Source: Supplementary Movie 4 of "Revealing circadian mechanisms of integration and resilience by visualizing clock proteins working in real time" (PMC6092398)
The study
The authors use high-speed atomic force microscopy (HS-AFM) to film purified circadian clock proteins of the cyanobacterium Synechococcus elongatus, and study how KaiA and KaiC interact at the single-molecule level. There are no cells in the movie.

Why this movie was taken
It belongs to a set comparing native KaiC with KaiC-ΔC, which lacks its C-terminal tentacles, each immobilized in two orientations. Here KaiC-ΔC hexamers sit on silane-treated mica (AP-mica) with the CII (C-terminal) end facing up, and KaiA has been added to the buffer, without ATP. It is one tapping-mode AFM view, not fluorescence: the orange-brown scale shows surface height, brighter being taller. The opening title reads "Interaction between KaiCII-ΔC and KaiA". Images were taken at 1.25 frames per second (0.8 s apart); the printed clock runs from 0 s to 12.8 s in the last usable frame. Scale bar 15 nm.

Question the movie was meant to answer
What, if anything, does added KaiA do at the exposed CII end of KaiC hexamers that lack the C-terminal tentacles?

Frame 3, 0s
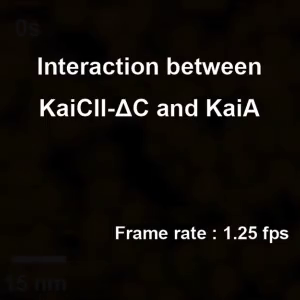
The system is the core of the cyanobacterial clock, reduced to two purified proteins. KaiC forms a hexamer of two stacked rings, CI and CII, roughly 10 nm across. In other work, the CII ring adds and removes its own phosphates over about a day, and flexible C-terminal tentacles extend from its outer face. KaiA dimers capture a tentacle and draw out its base, the A-loop, which pushes CII toward autophosphorylation. Later, KaiB assembles on CI and sequesters KaiA, so phosphate is lost again.

These KaiC-ΔC hexamers lack the tentacles but present CII upward to KaiA in solution. If tentacles are the main handle, KaiA should rarely stay; if the CII face has its own docking site, KaiA should linger. A bound dimer should appear as extra height on a ring, lasting one or more 0.8 s scans. Without added ATP, sustained phosphorylation is not being followed, so this tests binding.

The title covers a strongly dimmed scan at 0 s. Faint raised patches separated by lower gaps suggest protein on the mica, but neither individual rings nor bound KaiA can be resolved. The starting occupancy therefore remains unknown until the clear frames.

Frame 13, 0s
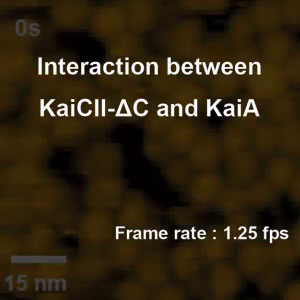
No molecular time has passed: the clock still reads 0 s and the same scan is only fading in, so the overall gain in brightness is not KaiA landing. What emerges is the arrangement of the KaiC-ΔC hexamers. They pack side by side as rounded particles about 8-10 nm across, as expected for single hexamers seen end-on, though their central pores are not resolved. Between them lie lower gaps, the longest about one hexamer wide and several long, which are probably bare mica.

This crowding presumably holds most hexamers in place, so later height changes can be followed on individual molecules. The gaps also matter as a control, because KaiA could stick to mica there without recognizing CII.

In the uncovered areas the hexamers have broadly similar heights, and none carries an obvious tall cap. That gives no sign of widespread stable KaiA binding, but the dimming and title could still hide a few bound dimers.

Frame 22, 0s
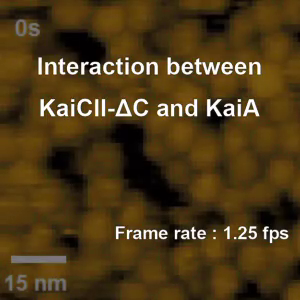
The proteins have had no time to act: the clock still reads 0 s and this is the same scan brightening, with every hexamer and gap in place, so KaiA has neither arrived nor left.

The clearer view does show that the KaiC-ΔC layer is not uniform. On one side of the long gap, hexamers are separate, rounded particles. At the far opposite edge they blur together into streaks along what is probably the scan direction. Molecules there may be held more loosely and shift as the tip passes, or KaiA may be touching them too briefly to be imaged whole; poor tip tracking would look similar. One scan cannot separate these.

A few hexamers stand slightly taller than their neighbours, but this modest spread could reflect tilt or seating on the mica as easily as bound KaiA. The well-resolved hexamers are therefore the best baseline for judging binding once the clock advances.

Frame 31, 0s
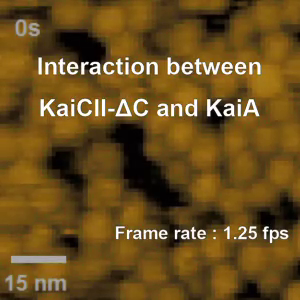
The proteins are still at 0 s: the same scan continues to brighten, and every hexamer and gap keeps its outline, so nothing has bound, left or moved.

The brighter view does sharpen the baseline. One KaiC-ΔC particle on the streaky side of the long gap is slightly lower than most neighbours, while a broader one across the gap, near the far edge of the layer, is among the tallest. A bound KaiA dimer would probably add a few nanometres on top of CII, but without a height calibration the taller particle could equally be a hexamer that sits higher or tilts on the mica. If it is KaiA, the extra height should disappear when the dimer leaves; if it is seating, it should persist.

The long gap contains no obvious raised particle, so KaiA is not visibly accumulating on the exposed mica there, although dimers that stay much less than one scan would be missed.

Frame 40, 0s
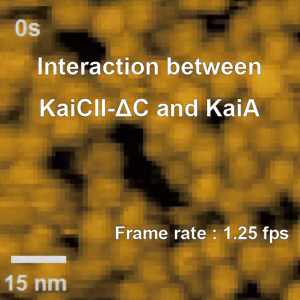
The proteins are still at 0 s: the same scan is finishing its fade-in, and hexamers and gaps brighten together without changing outline, so KaiA has not bound or left and no KaiC-ΔC hexamer has moved.

Near full brightness, the hexamers lining the long gap keep fairly clean borders from one scan line to the next. They lack neighbours on that side, so they should be the freest to slide; their clean edges suggest the mica itself holds them, at least while the tip passes, and crowding alone is not what keeps them in place. The broad particle across the gap remains the tallest, but only modestly so, and it shows no separate cap that would mark a KaiA dimer on CII. Whether its height comes and goes can only be judged once the next scan appears.

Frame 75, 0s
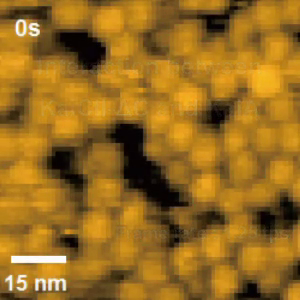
The proteins have still not advanced past 0 s; only the title has faded, and no hexamer or gap has changed. What this adds is a nearly complete starting census. The KaiC-ΔC molecules that were under the lettering form the same close-packed layer, with another small gap among them, and none carries a distinct cap. This largely removes the earlier concern that the title hid bound KaiA dimers: stable, widespread occupancy of CII is not evident in this scan. The broad particle across the long gap is still the tallest, and its cause is still open.

The absence of caps has a limit. A hexamer spans about a tenth of the field, so the tip spends only roughly 0.1 s of each 0.8 s scan crossing it. KaiA that landed and left between passes would be missed, and a shorter visit during a pass might raise only a few scan lines.

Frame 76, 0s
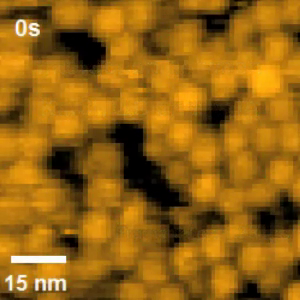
The proteins are still at 0 s in the same scan. With the title gone, the KaiC-ΔC layer is unchanged, so no KaiA has been seen to bind or leave.

The starting census is now complete: the uncovered hexamers around the small gap across from the long one have rounded tops and no distinct caps. The broad particle near the far edge is still the tallest, and a hexamer beside the small gap also stands slightly above its neighbours. This looks like a graded spread of heights rather than two classes, bare and KaiA-occupied, so uneven seating on the mica is probably the simpler explanation, though one scan cannot exclude a KaiA dimer on either. The small gap is about one hexamer across, so it is probably a vacant site in the layer. These two taller particles are now the ones to follow: height lost within a scan or two would favour a departing KaiA.

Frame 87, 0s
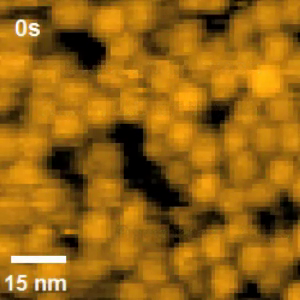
The proteins have not advanced: this is still the single 0 s scan held on screen, so its unchanged hexamers are not evidence that the KaiC-ΔC layer is stable or that KaiA is absent over time.

The held scan does show one detail relevant to brief binding. On the hexamers between the long gap and the neighbouring gap nearer the clock, a short, narrow raised streak covers only part of a molecule and a few scan lines. A similar sliver borders a small gap near the scale bar. A KaiA dimer touching CII and leaving while the tip crossed could leave such a mark, but so could a loosely held hexamer shifting or a momentary tip-tracking error. A dimer that stayed for the whole pass should instead raise a complete, rounded patch. These slivers are therefore weak candidates at most, and only repeated appearances on the same hexamers in later scans would favour KaiA binding.

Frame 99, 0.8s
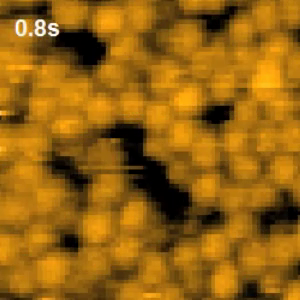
The KaiC-ΔC layer stays essentially in place through its first real step, and KaiA leaves no complete new cap on any well-resolved hexamer. The two tallest particles, the broad one near the far edge and the hexamer beside the small gap, both keep their extra height. That favours uneven seating, although a dimer that stays longer than 0.8 s is still possible.

Both narrow slivers from the first scan are gone. New ones appear elsewhere, including a line or so running from the low hexamer into the long gap. Because it reaches over apparently bare mica, it is poor evidence for CII recognition; a KaiA dimer passing under the tip, a loose hexamer or a tracking error could each make it.

The long gap has opened a few nanometres at its end away from the clock, while one flank has filled slightly. Molecules along it probably shift locally, so my earlier inference that the mica holds them firmly was too strong.

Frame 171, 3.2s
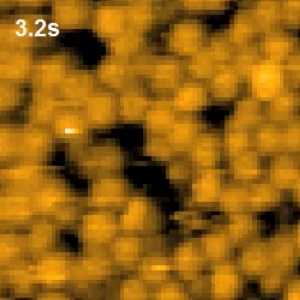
KaiA, if it is landing on CII at all, does so only in passing: over these scans no KaiC-ΔC hexamer gains a rounded cap that persists. Instead, short raised slivers flash on different molecules, each gone from its spot by the next scan. The tallest, at 3.2 s, sits on a hexamer beside the low one. It is only about 4 nm wide and a line or two deep, so whatever raised the tip was there for probably tens of milliseconds. Because it lies on protein, it is a better candidate for a KaiA touch than the streak across the gap, but a jolt of a loose hexamer or a tracking error remains possible.

The broad particle and the hexamer beside the small gap stay raised throughout, further favouring uneven seating over bound KaiA. Most hexamers hold position. At the long gap's end away from the clock, a lower particle looks fragmented and changes shape between scans, probably a loosely held protein shifting at the vacant edge.

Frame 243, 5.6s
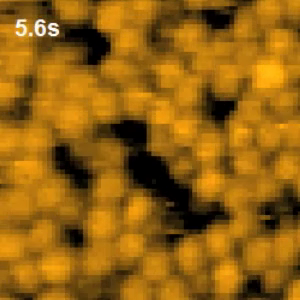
KaiA still forms no lasting cap on CII, while one long-raised KaiC-ΔC hexamer drops to its neighbours' height. This is the hexamer beside the small gap: its gap-facing edge breaks into jagged scan lines at 4 s, and by 4.8 s most of its extra height is gone and that edge has drawn back, letting the vacant site reach up alongside it. It no longer stands out at 5.6 s. My reading of its height as fixed seating was therefore too firm. A KaiA dimer held for more than 3 s could have left, but losing a cap should not by itself pull in the hexamer's margin, so a hexamer rocking, reseating or losing material beside vacant mica is more likely. The broad particle stays tall.

The bright touch seen at 3.2 s is gone by the next scan and does not recur on that hexamer, consistent with a very brief encounter or a tip jolt.

At the long gap's end, the fragmented protein appears partly, then at 5.6 s its site is almost empty apart from thin streaks. It is probably weakly held and moving faster than a scan, possibly pushed by the tip; KaiA need not be involved.

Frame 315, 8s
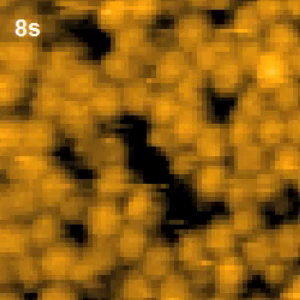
KaiA still does not settle on the exposed CII faces: through three more scans, no well-resolved KaiC-ΔC hexamer gains a rounded cap that lasts. Short slivers keep flashing, several on protein beside the long gap at 6.4 s, then elsewhere. One at the small gap's border at 7.2 s, perhaps faintly present a scan earlier, is gone by 8 s. That would fit KaiA making brief contacts without a tentacle to grip, but loose hexamers jolted by the tip would look similar. At 8 s a thin streak about one hexamer long crosses the long gap, and the gap's flank jumps sideways at that same line; a slip of the tip explains both, so at least some of these marks do not require CII.

The broad particle has now stayed tall for 8 s, so it is either seated high or, less likely, carries a long-lived KaiA dimer. The weakly held protein at the long gap's end shows only as thin streaks at 6.4 and 7.2 s, then mostly clears at 8 s, leaving the bare mica there about a fifth larger. The packed layer otherwise stays put.

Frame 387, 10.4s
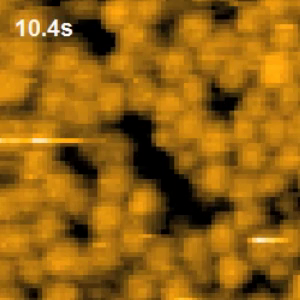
Contacts at the exposed layer become taller and longer, though not clearly more frequent, and KaiA still gains no stable hold on CII. Bright slivers flash at 8.8, 9.6 and 10.4 s, mostly on different hexamers and one or two scan lines deep, roughly 10-25 ms. The longest, at 10.4 s, spans nearly three hexamers within one line, too far for one KaiA dimer docked on a single ring; KaiA dragged by the tip, or a tracking error, is more likely.

A better candidate appears at 8.8 s between the long gap and the small gap below it: a raised, ragged patch lasts several lines, covering one hexamer and reaching its neighbour. It is weaker at 9.6 s, and by 10.4 s the hexamer is rounded again. KaiA could have rested there briefly without tentacles to grip, though a rocking hexamer could look similar.

The broad particle remains tall. Weakly held protein partly refills the long gap's end at 8.8 s, then retreats again, leaving it nearly as open at 10.4 s as it was at 8 s.

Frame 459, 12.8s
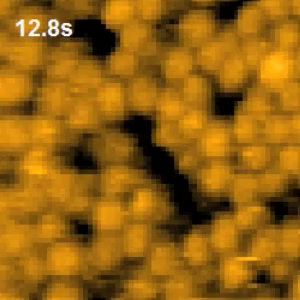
The strongest candidate for a KaiA contact comes at 12 s, at the margin of the broad, always-tall particle near the far edge. A tall patch about 8 nm wide lasts some six scan lines, roughly 70 ms, broken by a dip. It covers the particle's rim and the groove toward its neighbours rather than the centre of one CII ring, while the rest of the particle keeps its usual height. It is absent at 11.2 s and gone by 12.8 s. A KaiA dimer could have landed and left, though protein protruding at that rim is also likely to be jolted by the tip. The particle's unchanged height before and after suggests that its height was there independently, probably from high seating.

Weakly held protein moves at two vacant edges. At 11.2 s it refills part of the long gap's end and streaks across the neighbouring gap, shrinking each by roughly a third or more. By 12.8 s the long gap's end has largely reopened, while the neighbouring gap keeps a new, rounder outline.

At 12.8 s only a short sliver and one modestly raised hexamer on the streaky side stand out. No clear persistent KaiA cap forms on the tentacle-less CII faces over 12.8 s. That fits tentacles being the main handle, but needs comparison with native KaiC and with KaiC-ΔC without KaiA.

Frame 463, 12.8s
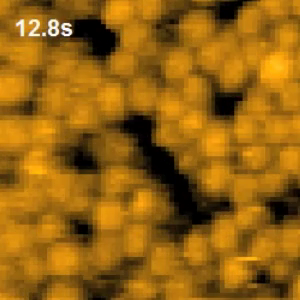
The proteins have not advanced: this is the same 12.8 s scan held on screen, and every KaiC-ΔC hexamer and gap keeps its outline, so no KaiA has been seen to land or leave, and the stillness says nothing about how long any contact lasts.

The raised hexamer on the streaky side, near the gap beside the long one, carries modest extra height that stops abruptly at one scan line. A KaiA dimer leaving mid-pass could do this. However, the neighbouring gap is cut off sharply at about the same line, so a small jump in tip tracking is probably the simpler explanation.

The sliver itself is one line deep and reaches from a hexamer's edge over the border of the small vacant site, so it does not mark a dimer seated squarely on one CII ring. The conclusion stands: contacts here are brief or ambiguous, with no clear stable KaiA binding.

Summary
KaiC is a two-ring hexamer. In other work, KaiA grips the flexible C-terminal tentacles on its CII ring and promotes autophosphorylation; solution scattering places the tethered KaiA dimer about 3.5 nm from the KaiC barrel (PMC3161067). Here those tentacles are missing, so KaiA in solution meets the bare CII face. At 0 s the KaiC-ΔC hexamers form a close-packed layer with a few vacant sites and no distinct KaiA caps. Through 12.8 s the layer largely keeps its arrangement, apart from about 4 nm of collective drift, which is probably instrumental. Short raised slivers flash on changing molecules, as at 3.2, 8 and 10.4 s. The longer candidates, at 8.8 s and 12 s, last several scan lines and then fade within one or two scans. These may be brief KaiA contacts, but tip jolts look similar. One raised hexamer drops by 4.8 s as its gap-facing edge retreats, while the broad tall particle stays high. Protein at the long gap's end is mostly lost by 8 s, partly returns at 11.2 s and has largely cleared again by 12.8 s. Nothing here reports phosphorylation.

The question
Added KaiA forms no clear, lasting cap on CII faces lacking tentacles. The companion movie of native KaiC with its CII end up, plus KaiA, shows what binding looks like: tall rounded caps on many hexamers, often lasting several 1 s scans and covering more than a tenth of the field at any moment. By the same brightness criterion, no cap-sized patch here survives to a second scan, and only the 12 s patch qualifies at all; it sits on a particle's rim. The broad particle is raised far less than those caps. This strongly fits tentacles being the main handle. It is one field per protein, with slightly different frame rates and uncalibrated height scales, so it does not exclude rare or very brief docking. The streaks at 8 s and 10.4 s show that similar marks need not mean docking on CII, and visits between tip passes would be missed. KaiC-ΔC without KaiA is still needed to say whether the slivers involve KaiA.

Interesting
1. Height differs persistently between hexamers: the broad particle stays tall and one beside the long gap stays low at 0, 8 and 12.8 s. This could reflect seating, tilt, orientation or incomplete assembly; a long-lived KaiA dimer on the tall one is less likely, and persistent tall particles also occur in the companion movie of KaiC-ΔC with CI up. The difference is clear, its cause uncertain. Calibrated heights before and after adding KaiA, with orientation-specific tags, could separate these.

2. Protein at the long gap's end fragments, nearly disappears, returns at 11.2 s and retreats, and the neighbouring gap partly fills in that same scan. It may be a loosely held hexamer, or fragment, exchanging between positions. I am fairly sure it is mobile, but not whether the tip drives it. Vary tapping force and scan direction, without KaiA.

3. Short slivers also appear in the companion movie of KaiC-ΔC with CI up plus KaiA, at similar numbers per scan, and here they show no preference for hexamers beside gaps. So most probably need neither an exposed CII face nor a free hexamer side, and may be tip jolts or KaiA brushing past. Confidence is moderate, with few events. Count marks with and without KaiA, using single-line scanning to resolve their durations.

